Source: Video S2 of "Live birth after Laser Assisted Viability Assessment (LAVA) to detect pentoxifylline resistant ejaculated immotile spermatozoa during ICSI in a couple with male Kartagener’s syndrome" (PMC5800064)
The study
The authors report a couple treated by intracytoplasmic sperm injection (ICSI), in which the man has Kartagener's syndrome, a form of primary ciliary dyskinesia, and ejaculated sperm that do not swim. Because motility cannot be used to choose sperm, they try a laser-based viability test (LAVA) while picking sperm for injection.

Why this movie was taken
It demonstrates the laser test. Washed, unstained ejaculated human sperm lie in a pool of buffered medium under oil in an ICSI dish, viewed by light microscopy on an inverted microscope with a heated stage (400x magnification). This pool was not the one given pentoxifylline. A yellow arrow marks a chosen sperm with a visible tail; a red dot marks the laser target on the distal part of the tail. Each chosen sperm gets a single shot (1480 nm diode laser, 350 µs pulse). Micromanipulation tools are used to retrieve sperm. Single view; time interval and scale bar are not given.

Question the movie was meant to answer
Does an immotile sperm react visibly to one laser shot on its tail, and if so, how?

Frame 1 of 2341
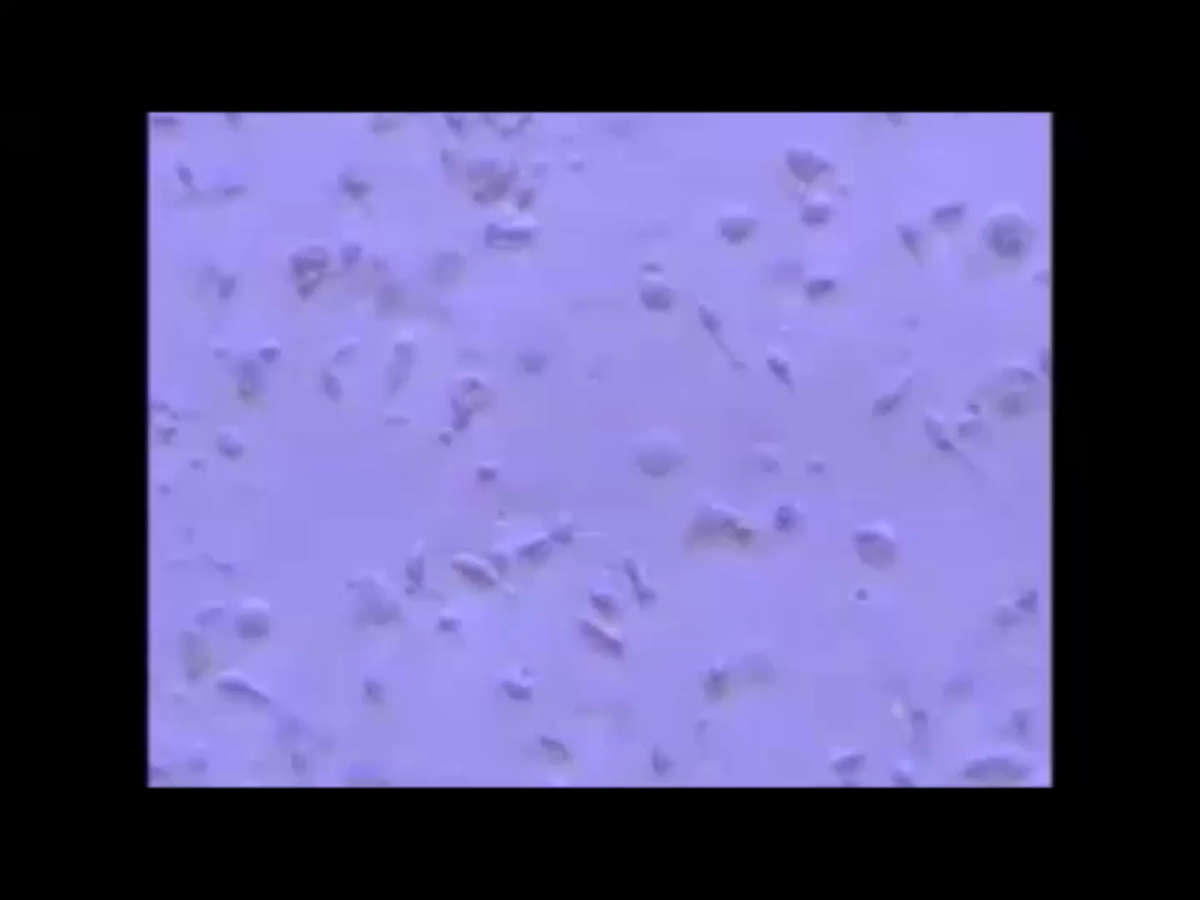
The cells of interest are ejaculated sperm from a man with Kartagener's syndrome, lying among many round cells (probably leukocytes or immature germ cells) and fragments that survived washing. A sperm carries its DNA in a compact head. Its tail is built on an axoneme, where dynein arms pull on neighbouring microtubule doublets and burn ATP, supplied by midpiece mitochondria and by glycolysis along the tail, to make it bend. In primary ciliary dyskinesia this machinery is faulty, often because dynein arms are missing, so a sperm can be alive with an intact membrane and still not swim. Stillness therefore cannot separate living from dead.

The laser test asks a different question: does the tail respond to a brief local heat pulse? In other work, viable sperm curl or coil the tail after such a shot, much as they do in hypo-osmotic medium, while dead sperm stay unchanged. The mechanism is not settled; local membrane injury with water and ion entry is a plausible guess.

The sample appears to be at baseline, with no arrow or target dot yet. A few sperm near the centre and to its right have tails extended fairly straight behind the head, with no coil. One frame cannot show immotility.

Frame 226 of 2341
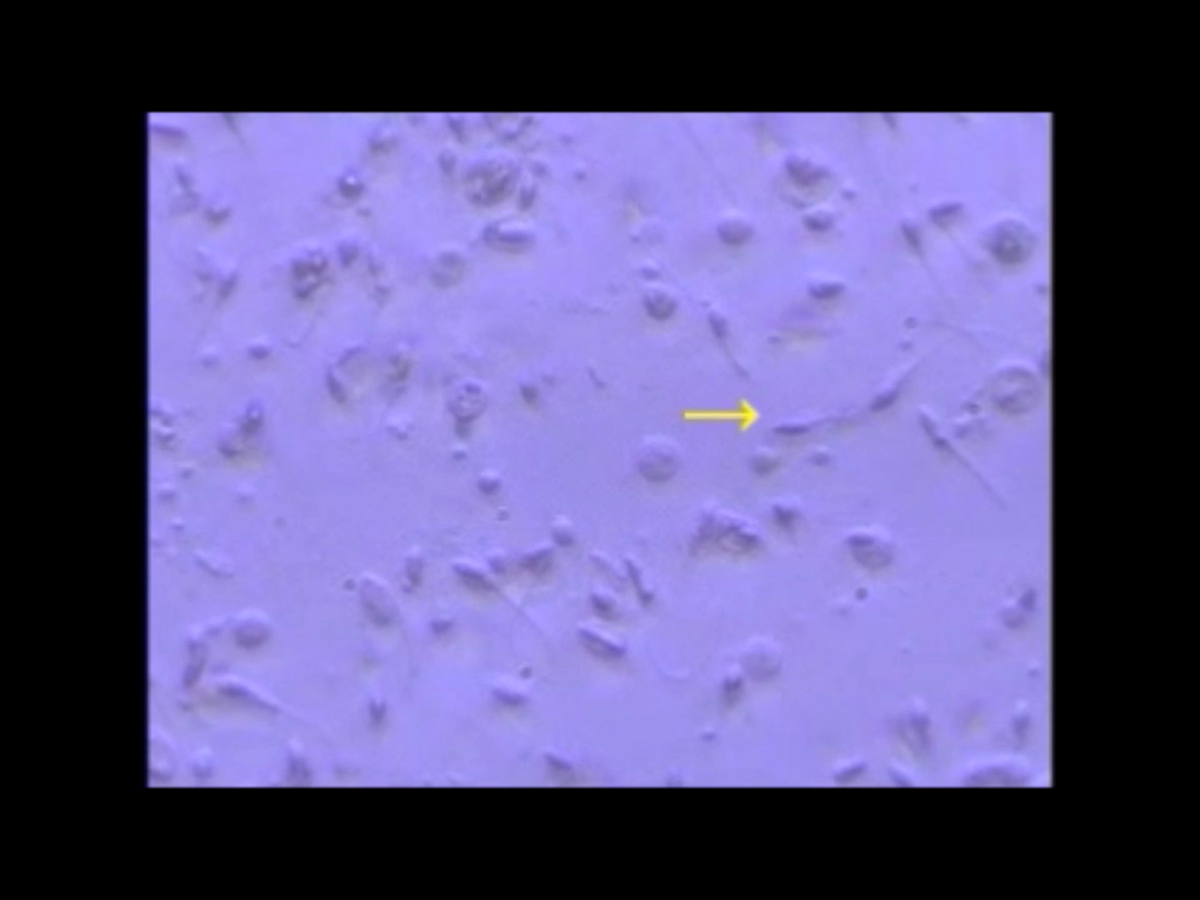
The chosen sperm answers the laser by turning. Once it is marked, the target appears on the far part of its tail, well away from the DNA, and for many frames before that the cell is still. Roughly ten frames later its head begins to swing, and most of the turn is over within another twenty: the head ends about one and a half head lengths from where it was, and the tail, which first trailed down and away from the neighbouring sperm's head, now runs toward it. Only slow settling follows. The tail stays extended, without a coil and without a bend travelling along it, so this is not swimming.

Nearby sperm largely keep their positions and orientation, so drift of the whole pool is unlikely, and the stillness before the target against the turn just after it makes a shot-linked response the best reading. Probably the heated tail bends, through water and ion entry or through residual dynein activity, and levers the cell round. A tail stuck at its far end that recoils when heated would look similar, so the turn supports viability only moderately.

Sharper imaging now reveals tails on more sperm than the first frame suggested, and a long, accessible tail is what the test requires.

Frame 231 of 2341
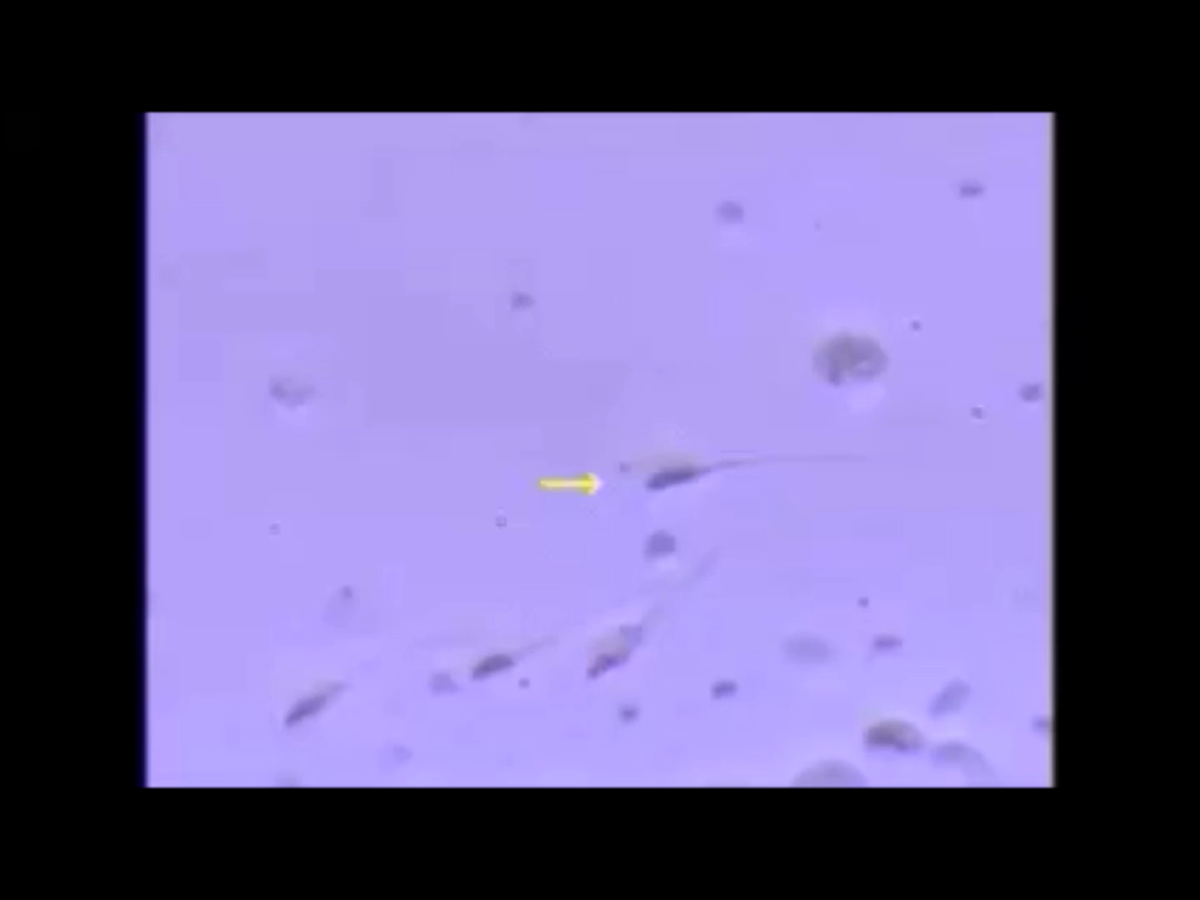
The movie has cut to another, sparser field with a different arrowed sperm, so the change is not a response by the first cell. This sperm lies with its thin tail extended away from the head in one shallow curve, without coiling. That shape gives a clear baseline and leaves the distal tail free of other cells, where a laser pulse could be placed without hitting a neighbour. No target dot is visible yet.

Several sperm nearby share roughly the same orientation, tails pointing the same way. Fluid flow probably aligned them as passive rods before they settled, as expected for cells that cannot steer or swim; one still view cannot prove it. The straight tail says nothing about viability, since living and dead cells can both look like this.

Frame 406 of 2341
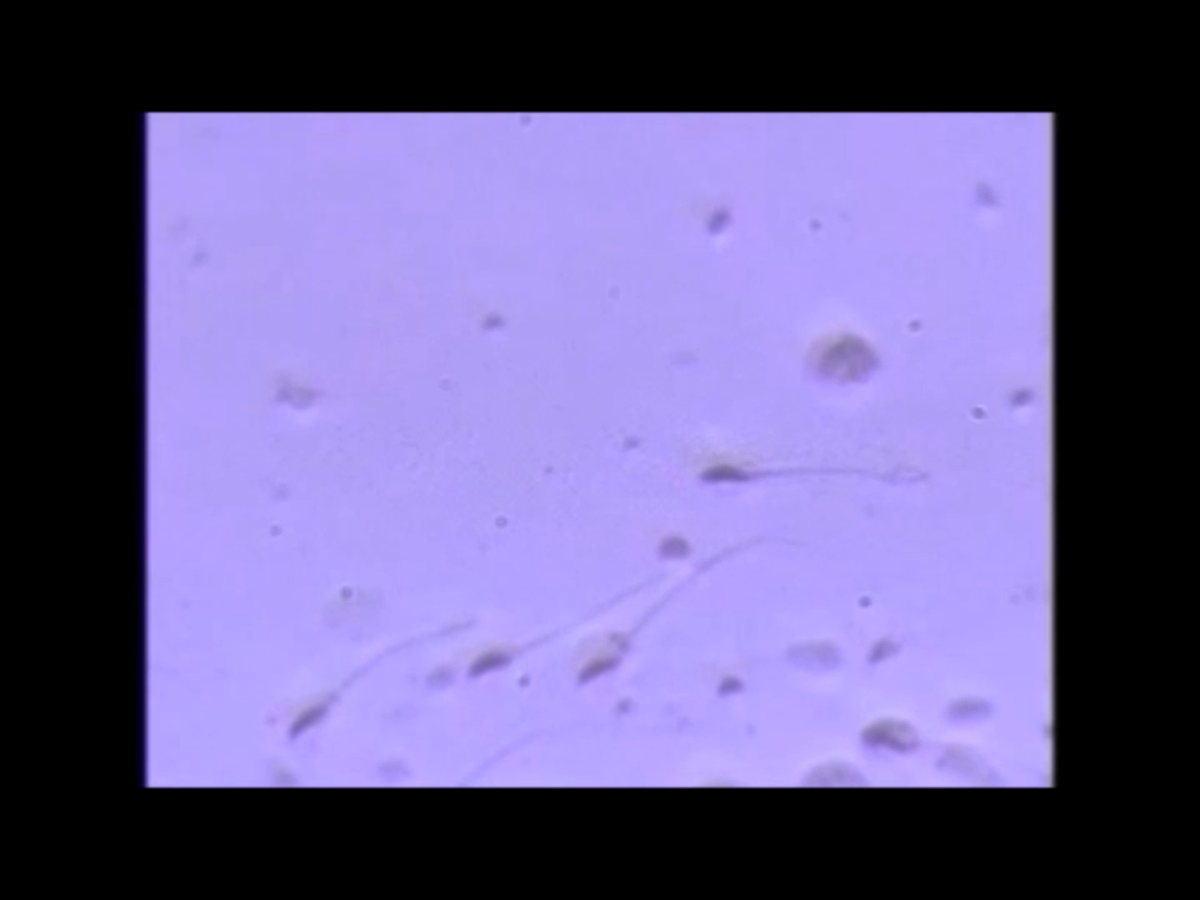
The chosen sperm's tail curls at its far end after the laser targets it, the response this test looks for. The tail lies still and nearly straight until the target appears on its distal part. Within four frames the far tail bows and the head starts to move, and within about eight frames the head has been drawn roughly one head length toward the tail, which now has a shallow S shape. The tip then slowly turns up into a hook, and the hook folds back into a narrow loop that closes about ninety frames after the target. Neighbouring sperm keep their tail shapes, so flow through the pool is a poor explanation.

The fast pull and the slow looping may be two steps. The loop builds up far longer than a 350 µs pulse lasts, which suggests a cellular response more than direct heat distortion.

In other work such curling marks a living sperm (PMC8507098). Probably the heat made the membrane leaky, and water and ions entered a tail still holding gradients, bending it osmotically. Calcium acting on residual dynein is another possibility. Without a known dead sperm for comparison, viability is supported, not proven.

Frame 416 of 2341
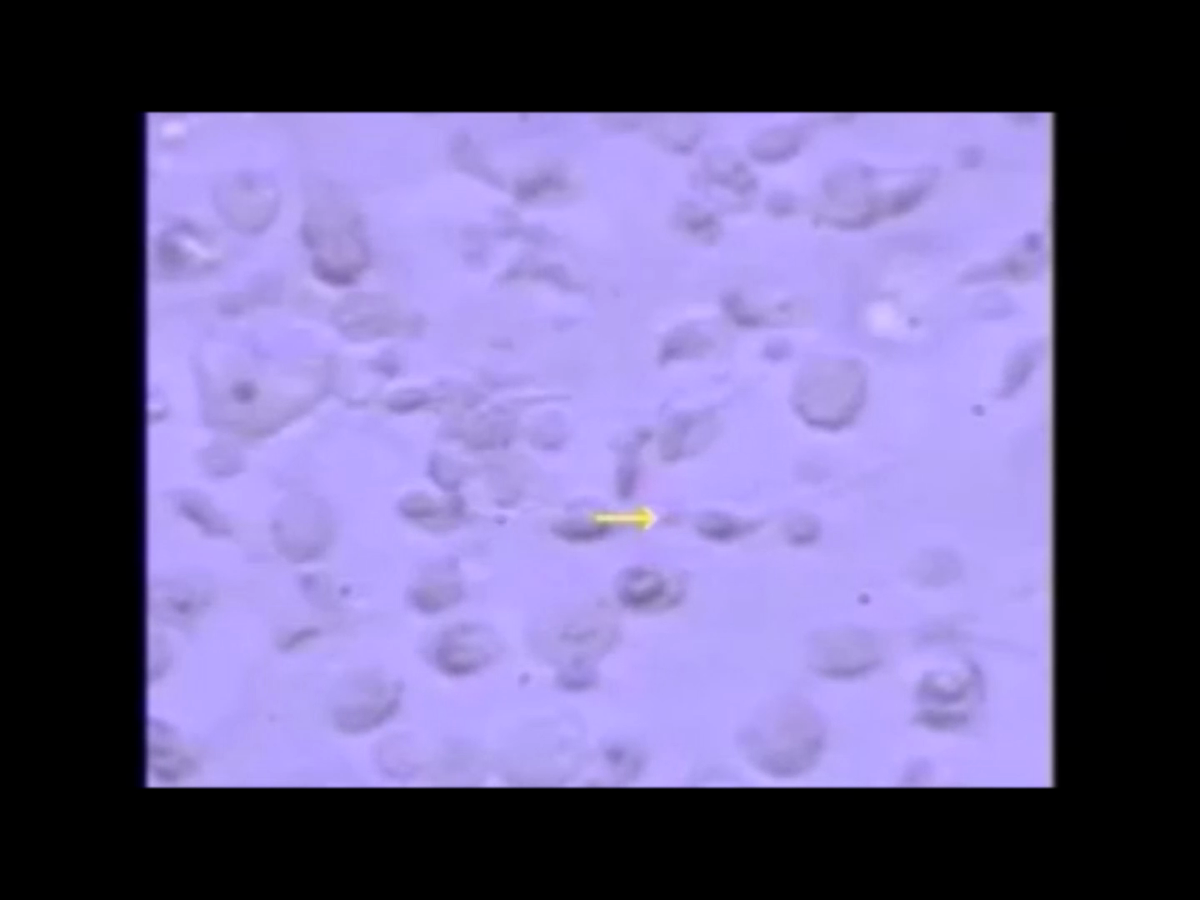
The test has moved to another sperm in a different, much more crowded field, so nothing here is a later stage of the curling seen before. The previous sperm kept its distal loop to the end of its clip. It did not spring straight in those last frames, which fits a sustained change in the tail better than a passing twitch, although the clip is too short to show it is permanent.

The newly arrowed sperm appears to be at baseline. Its head is compact with a short tapering stretch of tail behind it, but the rest is hard to follow among round cells, and no curl is evident. No laser target lies on its tail yet, and no shot or response is seen.

Many round cells, probably leukocytes or immature germ cells, surround it, along with a broad flat cell with a small dense nucleus, probably squamous epithelium. Neither sperm nor neighbours move over these few frames, so viability remains open.

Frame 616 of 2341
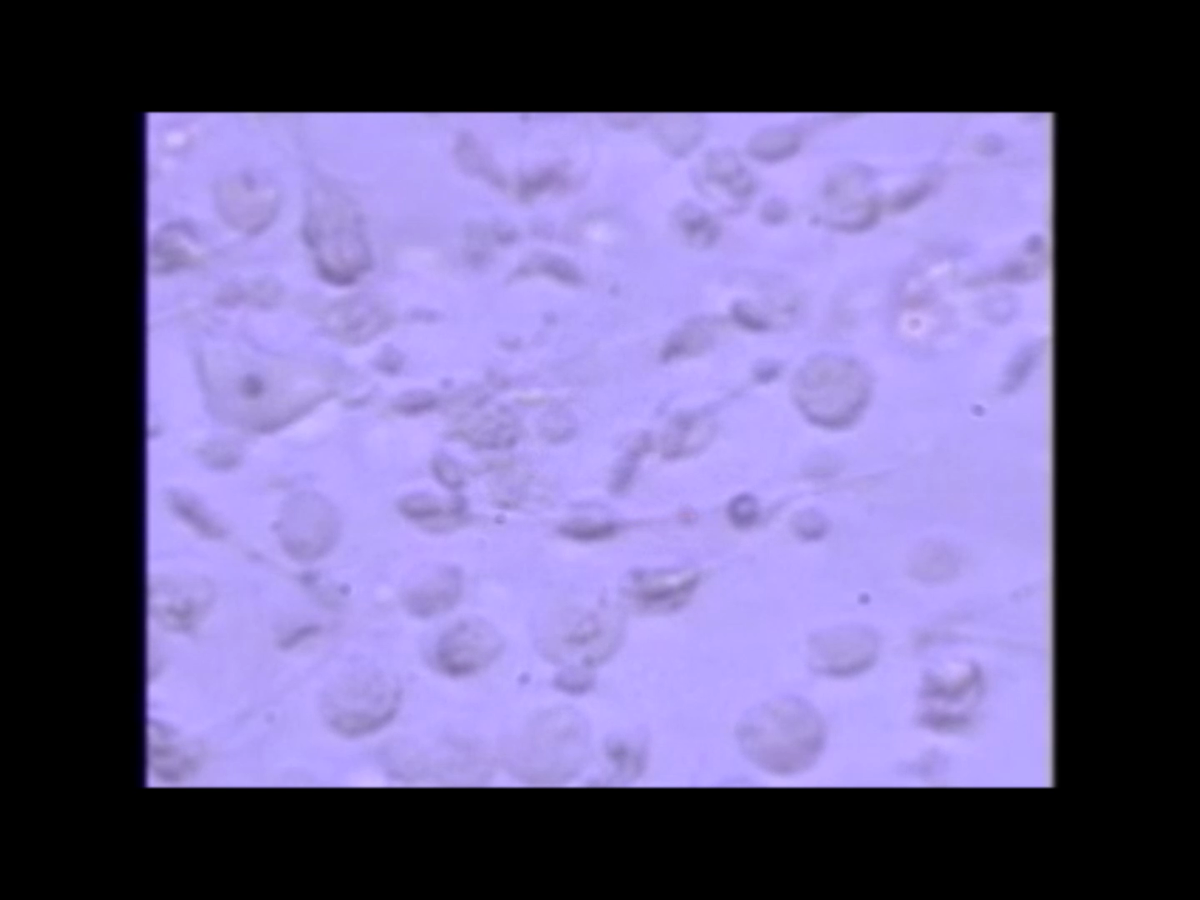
The chosen sperm, the spindle-shaped one, responds weakly when its tail is targeted: its head is tugged tailward and then slowly tips, without a visible distal curl. As the view sharpens, its tail can be followed as a long, nearly straight strand running obliquely past the small round cell next to it, and the target appears far along that strand, away from the DNA. Within four frames of the target the head jerks a fraction of its length tailward. Over roughly the next hundred frames it shortens from a spindle into a compact ring, having moved rather under half its length in all, and the ring then persists. A fairly straight tail strand still runs away from it, fainter toward its end.

The ring is probably the head turned end-on, since it forms gradually where the head lay. Neighbouring cells hold their places, so bulk flow is unlikely, and the abrupt first tug at the moment of targeting ties the movement to the laser. A tail bending out of focus as water and ions enter, or through residual dynein, could twist the head in this way. Recoil of a tethered tail remains possible, so this supports viability less than the open loop of the earlier sperm.

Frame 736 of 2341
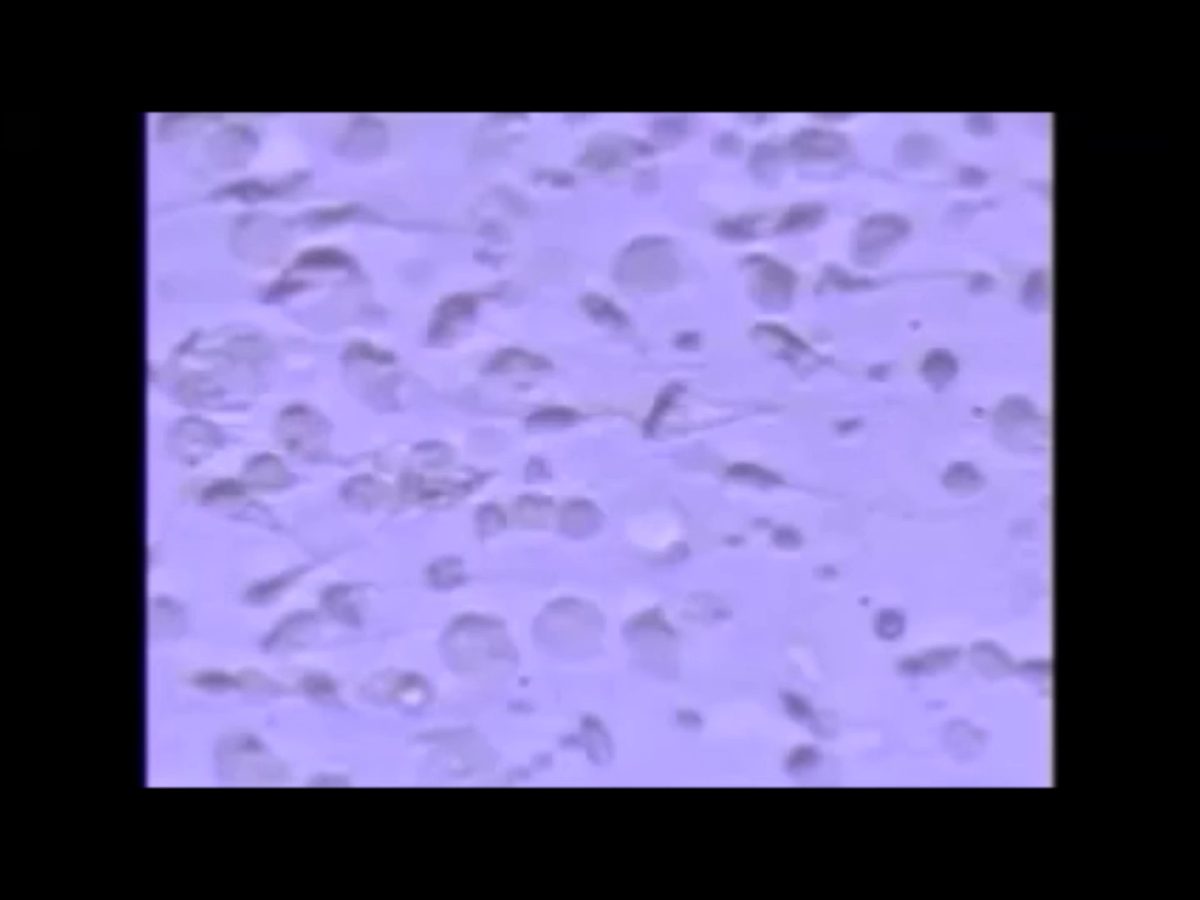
Another sperm was tested in full between these two views, and its tail and head move after the laser is placed, moderate-to-weak support for viability. Lying near the edge of the pool, it holds still at first, its thin tail extended obliquely from an oval head, until the target flashes at the far end of the visible tail, away from the DNA. Over the following thirty frames or so the head tips strongly and shifts by less than half its length, and the straight tail fades from its old line. The head then swings back toward its first orientation, with the visible tail standing steeper.

Neighbours mostly stay put, so flow through the pool is unlikely. The turn runs for tens of frames after a sub-millisecond pulse would have ended, so a bending tail may have levered the head round, through water and ion entry or residual dynein. A faint crosswise strand at the end of the steepened tail could be a hook, but it is too dim to confirm. Passive recoil and relaxation remain possible.

The view is now another crowded field, where no sperm is yet marked and no response can be judged.

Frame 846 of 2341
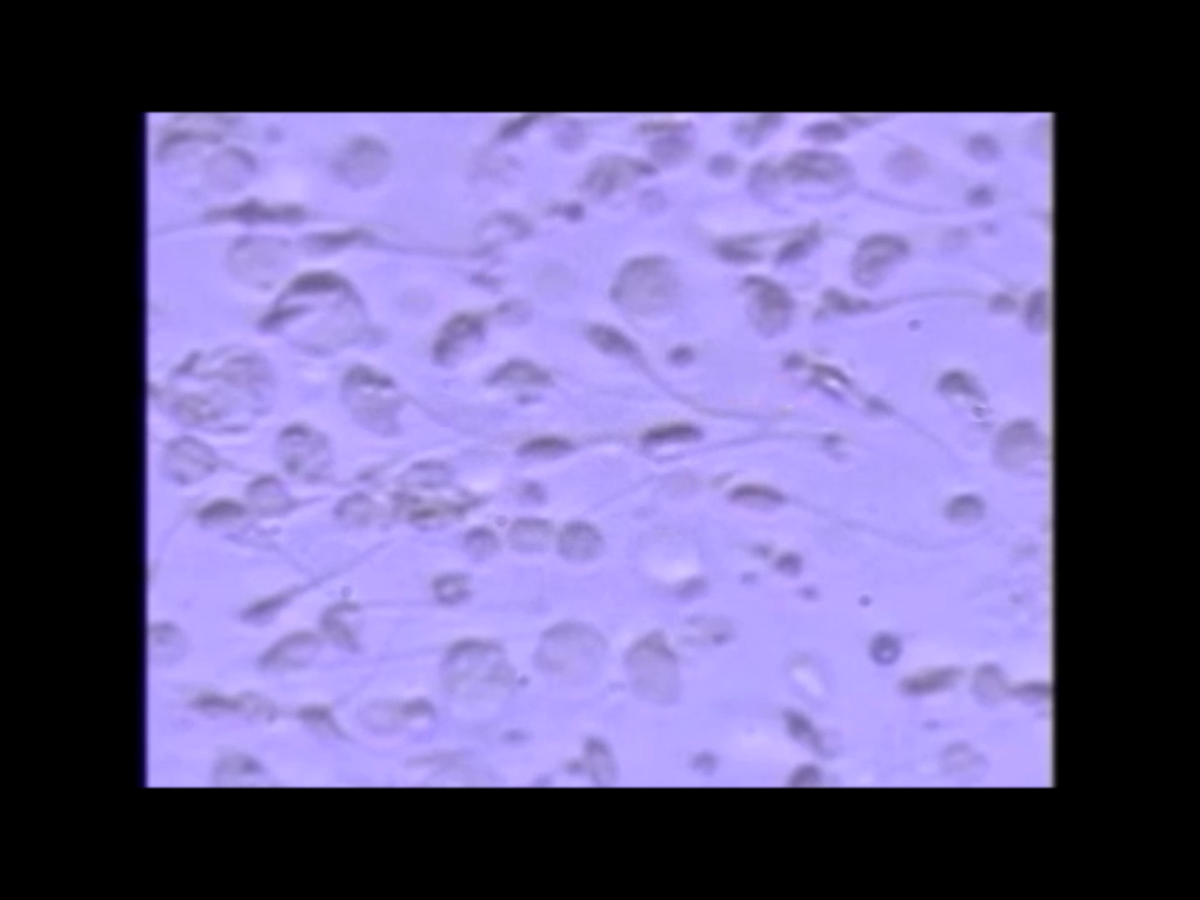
The arrowed sperm's head and midpiece jerk tailward as the laser targets its far tail, though no distal coil forms. The cell holds still with its tail running obliquely away until the target appears on the distal tail. Within four frames the front part shortens and becomes more refractile, then over about a dozen frames elongates again well over half a head length farther toward the tail, with a fairly straight strand still beyond it. After that it changes little. Water entry or residual dynein could be bending the tail and pulling the head, but a head tipping edge-on after passive recoil would look similar.

The neighbours complicate the reading. An unmarked sperm some way off, still until then, starts to pivot as the target shows and goes on turning from steep to nearly flat. A round cell close to the target shifts and looks crescent-shaped soon after. These movements therefore seem to be set off by the shot, perhaps through tangled tails, a local current or heat spreading beyond the tail. A sudden head movement at the shot is thus not by itself proof of life; a change in the tail's own shape is better evidence.

